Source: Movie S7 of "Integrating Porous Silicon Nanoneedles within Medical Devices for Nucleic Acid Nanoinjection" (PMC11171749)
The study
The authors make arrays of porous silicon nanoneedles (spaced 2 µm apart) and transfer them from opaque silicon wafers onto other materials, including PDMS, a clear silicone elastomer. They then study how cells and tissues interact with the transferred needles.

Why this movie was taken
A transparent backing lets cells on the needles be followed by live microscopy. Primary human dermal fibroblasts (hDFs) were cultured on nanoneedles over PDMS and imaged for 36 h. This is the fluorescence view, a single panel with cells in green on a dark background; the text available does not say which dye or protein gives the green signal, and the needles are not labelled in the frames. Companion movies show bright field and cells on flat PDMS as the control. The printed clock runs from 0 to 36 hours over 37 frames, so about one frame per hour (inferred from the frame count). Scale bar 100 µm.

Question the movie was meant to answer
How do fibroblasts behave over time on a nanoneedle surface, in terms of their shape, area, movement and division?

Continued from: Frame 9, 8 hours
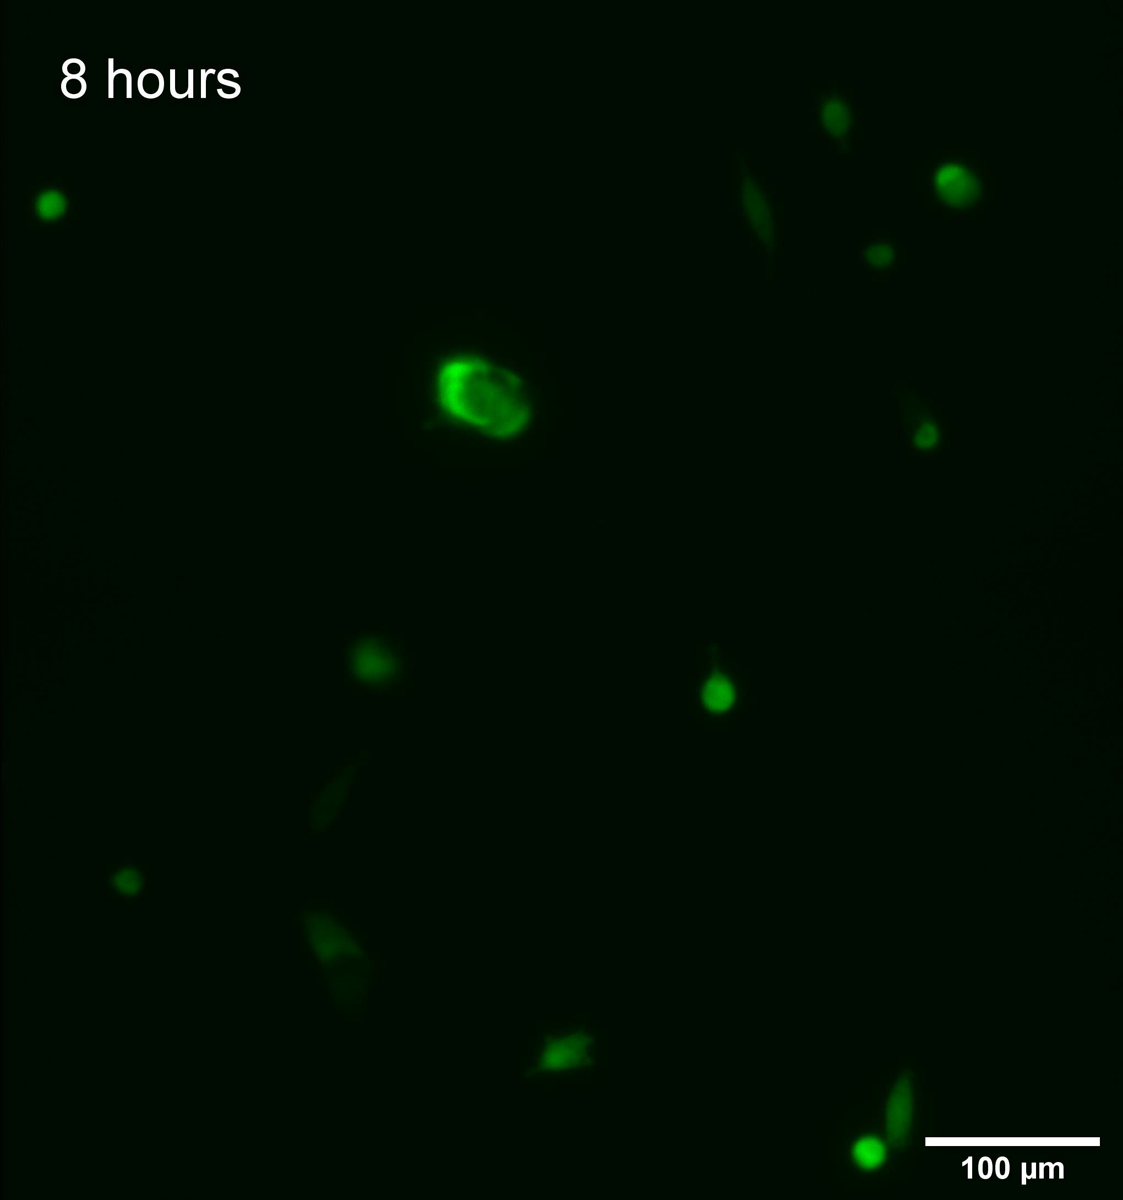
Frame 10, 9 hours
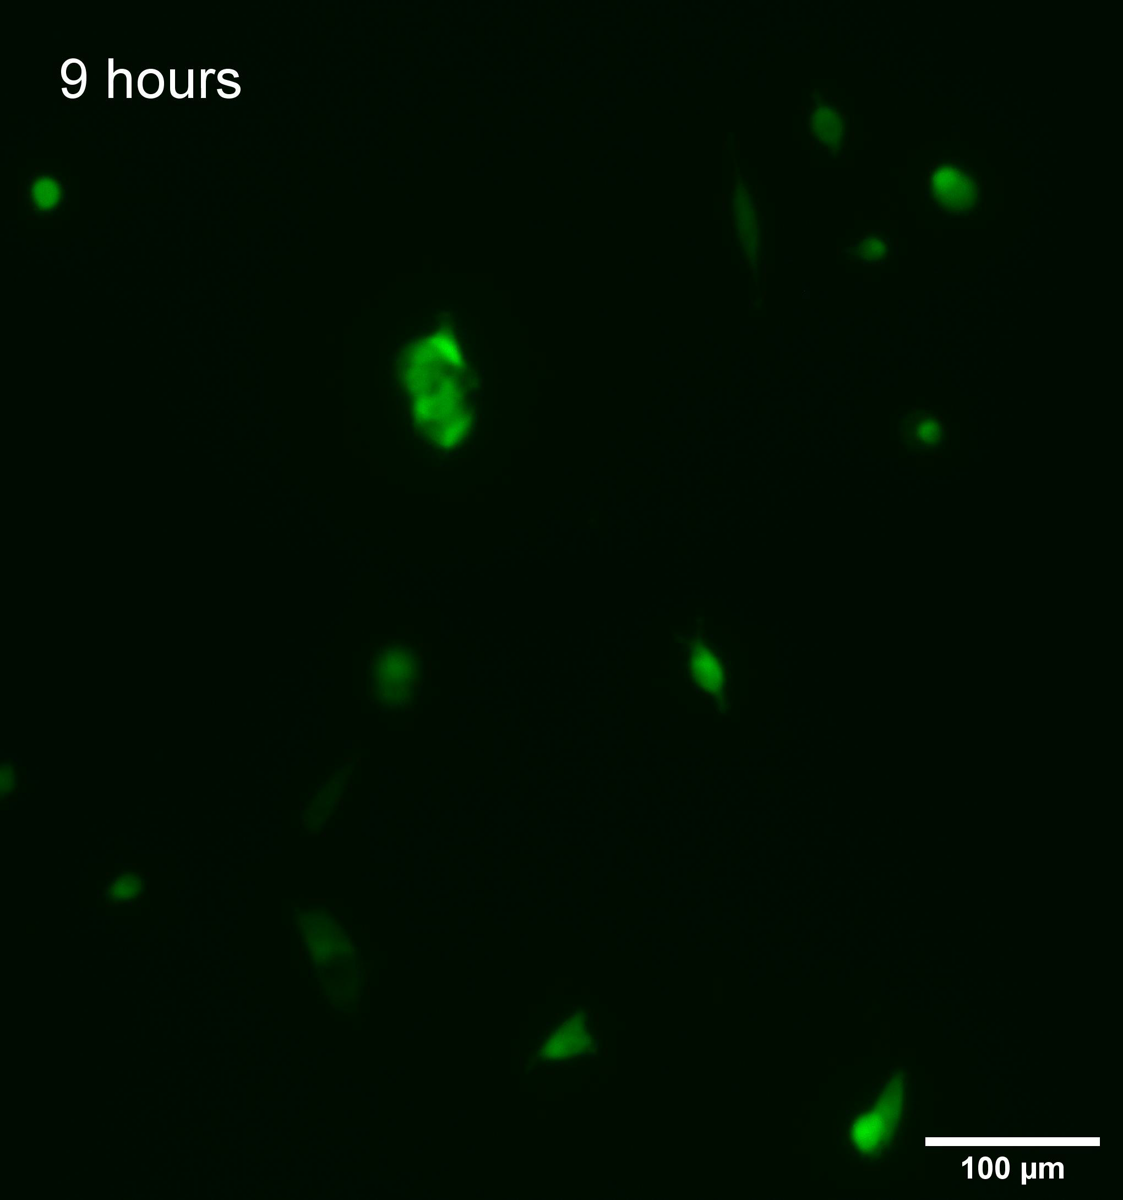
The fibroblasts tip back toward spreading, and the branched cell shows that a rounded cell can recover along a remnant of its old grip. At 8 h it hung by one thin thread; it is now a spindle about 55 µm tip to tip, shifted roughly 15 µm toward that thread, with fine processes there and a short tail opposite. The thread may have stayed anchored and guided re-spreading. In the companion bright-field view, however, this cell sits on a crack in the needle layer running in nearly the same direction, and the upper right spindle, which lengthens to about 100 µm, lies along another. Grooved surfaces align fibroblasts (PMC2995739), so crack edges may be guiding both. A small dim cell beside the upper right spindle sprouts a process.

The long-rounded sphere at lower right moves about 10 µm against its spindle neighbour, and their outlines merge. Cell–cell adhesion with traction from the spindle could explain this; fusion cannot be judged.

The large body changes from a smooth oval to a lumpy mass about 75 µm long with a new process, consistent with several cells pulling on one another. A rounded cell appears at the left edge, possibly the spindle missing at 8 h. No division is evident.

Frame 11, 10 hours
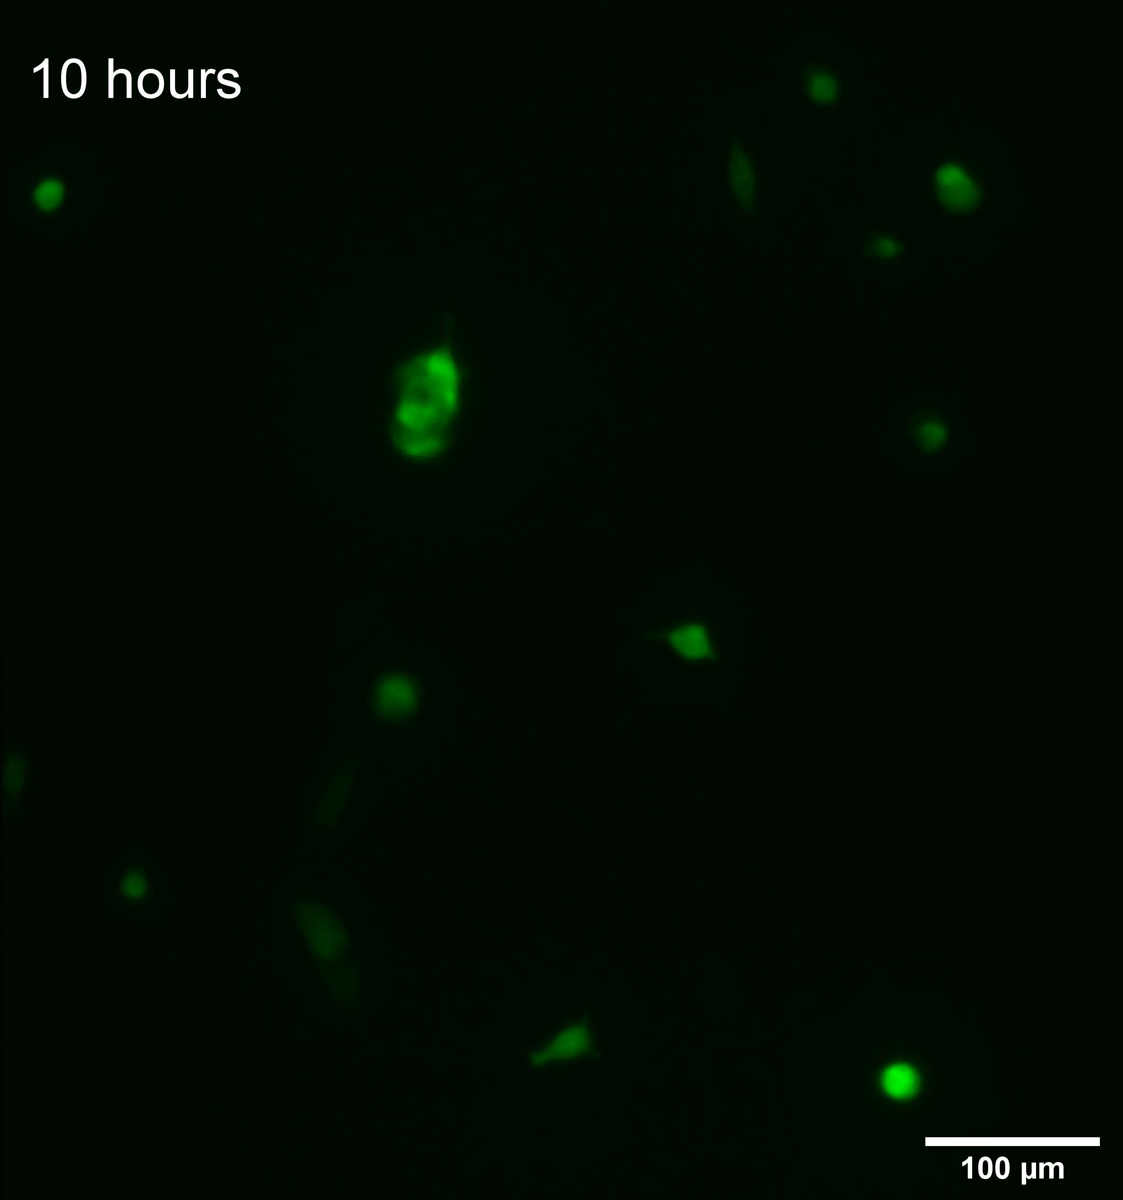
The fibroblasts swing back toward retraction, so the spreading at 9 h was not a lasting shift. The upper right spindle shortens from about 100 to 45 µm: its upper tip holds while its lower tail withdraws and the body moves about 25 µm upward. That is what myosin tension would do once the lower grip fails. The topmost cell shifts about 20 µm in the direction of its upper process and rounds up.

The branched cell stays attached but turns. Its body moves nearly 20 µm toward the fine processes, and only the leftward one remains clear, probably because that one gained traction.

At lower right, the sphere and spindle are replaced by one rounded body, about 23 µm across, near the spindle's far tip. It carries about 40% more signal than the sphere did alone and most of what the pair carried together, so both cells are probably still in it, rounded up together or overlapping; fusion cannot be shown. The large body narrows and shifts slightly away from its upper process, leaving a thin, probably still-anchored thread. No division is evident.

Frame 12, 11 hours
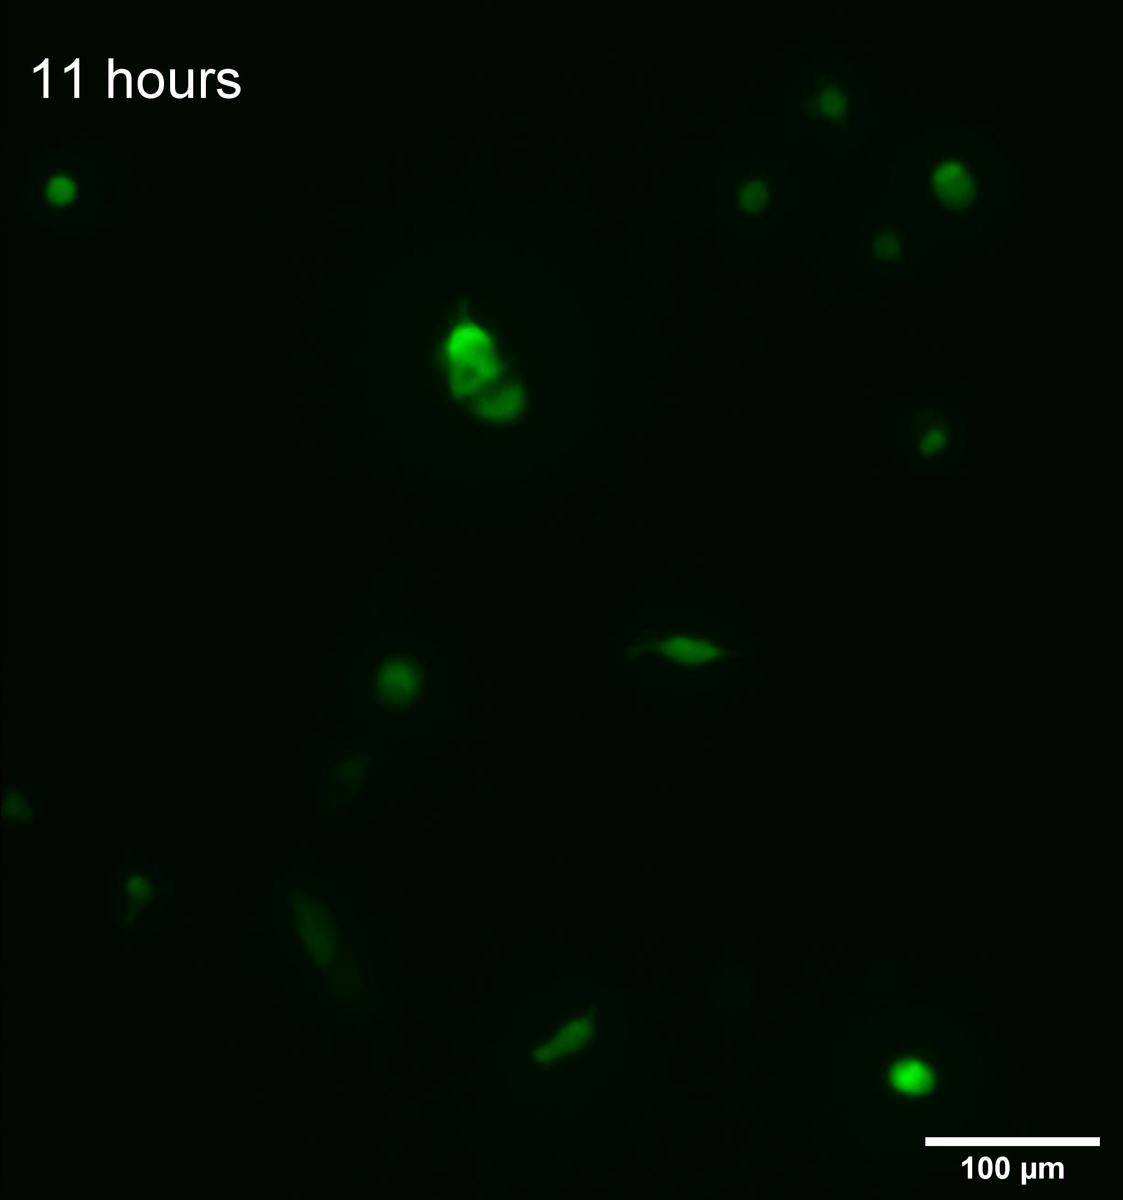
The fibroblasts remain out of step, but the branched cell now regains a clear axis. From a compact body it stretches into a spindle about 60 µm long with hardly any movement of its centre. Its leftward process has lengthened and a pointed tip extends opposite, supporting the idea that this process gained traction; tension between two grips probably draws the body out. The upper right spindle does the reverse, completing its retraction by rounding to about 18 µm toward its lower end as its upper grip apparently fails in turn. The topmost cell and a small rounded cell at lower left each put out short processes.

The large body swings its lower end about 50 µm sideways while its threaded upper end moves only about 20 µm, as if the thread were a partly yielding anchor. A cleft now separates a bright upper part from a dimmer lower lobe. That unequal label favours a cluster of distinct cells over a dividing one, though thickness could also contribute. No division is evident.

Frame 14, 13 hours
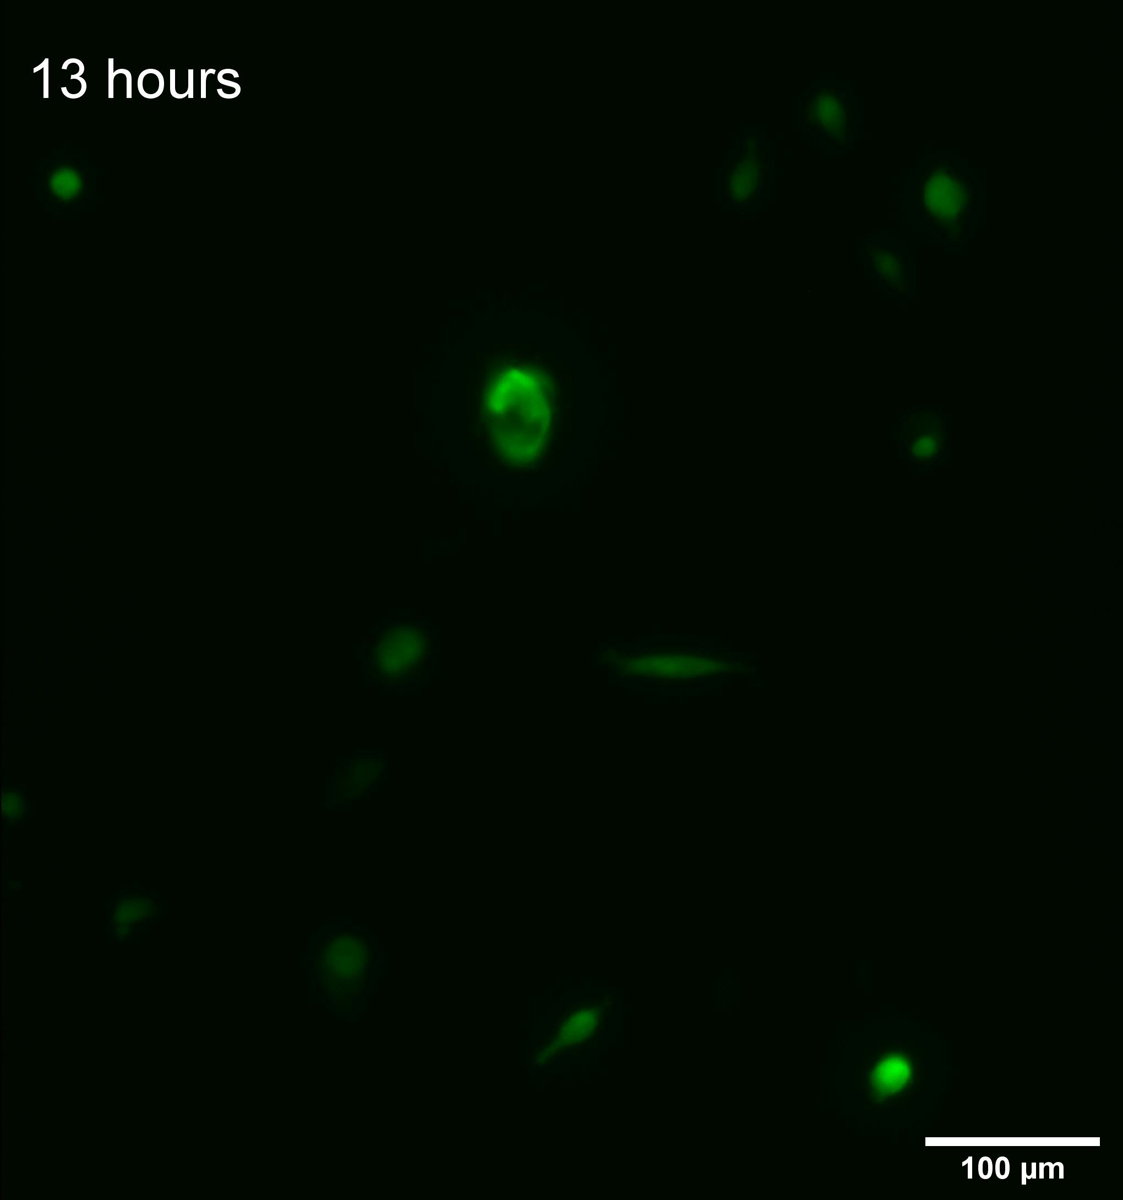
The fibroblasts are still out of step, but the branched cell now keeps its axis. It stretches from about 60 to 90 µm, dimming as it thins, while its centre moves only about 10 µm; probably both ends grip and balanced tension holds it in place. In the companion bright-field view it spans a junction of cracks in the needle layer, which may offer it edges to hold. The bottom spindle also keeps its line, rounding at 12 h on two thin threads and then re-extending along the lower one; it too lies along a crack, so retained threads and the crack cannot be separated as guides. The dim upper right cell regrows an upper process, whereas the dim spindle at lower left rounds between 12 and 13 h.

The large body loses its upper thread by 12 h and shifts about 20 µm away from it, as if that anchor failed. Its cleft vanishes by 13 h, leaving a compact oval around a dim interior, perhaps cells packing around a gap.

The bright lower right sphere becomes two-lobed at 12 h, then one rounded body again. This fits two adherent cells better than division.

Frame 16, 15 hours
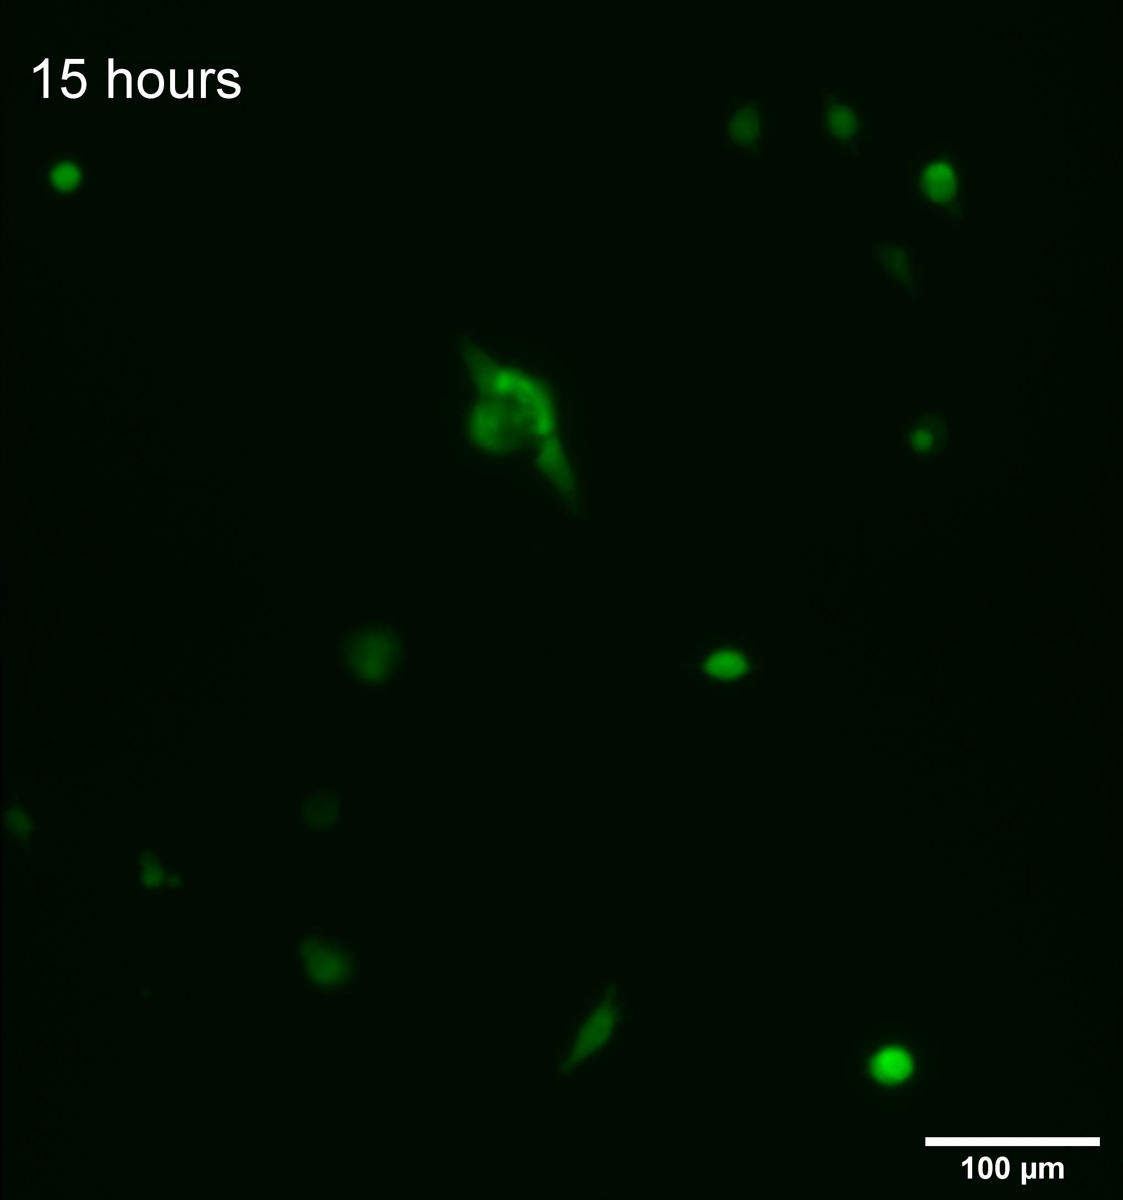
The fibroblasts' grip still gives way abruptly, and the branched cell shows that a settled axis is no guarantee of firm adhesion. It remains an approximately 90 µm spindle through 14 h, then within an hour shortens to a bright oval about 27 µm long, displaced roughly 30 µm toward its right end. The left adhesions probably failed under myosin tension, so the traction I credited there did not last; mitotic rounding remains possible. A dim cell at lower left likewise rounds toward its lower end by 15 h.

The large body does the opposite, sprouting processes at two ends by 14 h and reaching about 120 µm tip to tip by 15 h. A curved band joins them around a rounded mass, as if one spreading cell of the clump wraps its neighbours.

The dim upper right cell travels about 30 µm along its regrown process, then rounds, suggesting the process gained traction and pulled it forward. No division is evident.

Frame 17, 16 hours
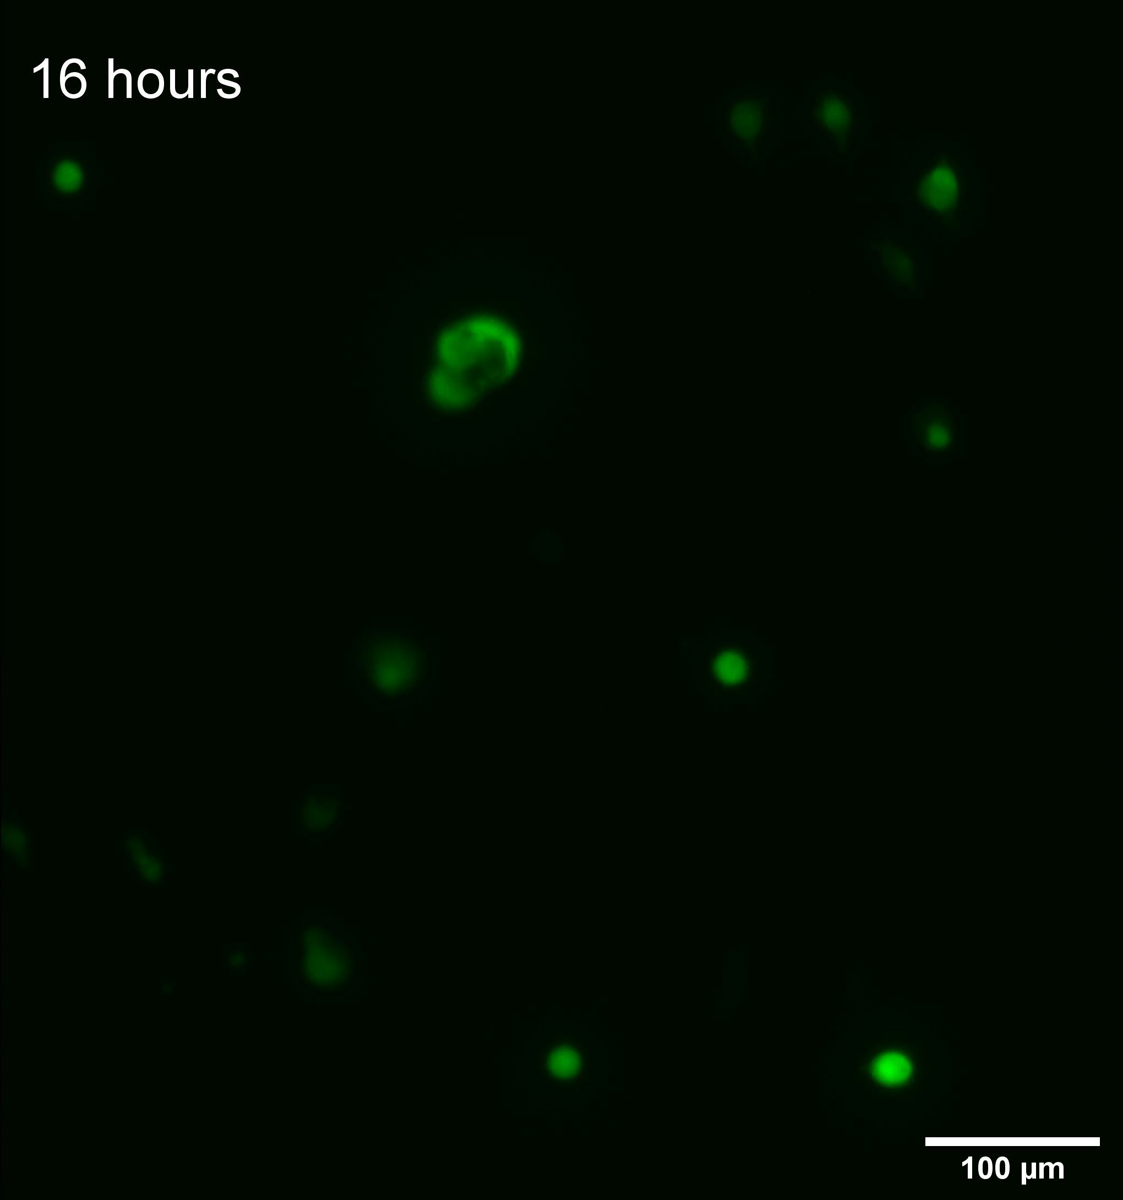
The fibroblasts swing back toward retraction, and the large body loses both of its long processes within an hour. From about 120 µm tip to tip it compacts to about 65 µm, moving roughly 35 to 40 µm onto the site of its upper process. The lower grip probably failed first and myosin tension pulled the mass toward the upper anchor. The bright curved band persists, now arched around a dim interior beside a separate rounded lobe. Bright field shows a clump of rounded cells here, with the lobe as a distinct cell at its edge, so the band is probably a brighter cell lying around or over dimmer neighbours.

The bottom spindle does the same on a smaller scale, rounding from nearly 60 µm to a 20 µm sphere at its lower end, the side that guided its earlier recovery. The branched cell finishes rounding almost in place; hourly frames cannot yet separate retraction from mitotic entry, so whether it re-elongates or splits will decide. Only the small cell at lower left clearly elongates, to about 30 µm. No division is evident.

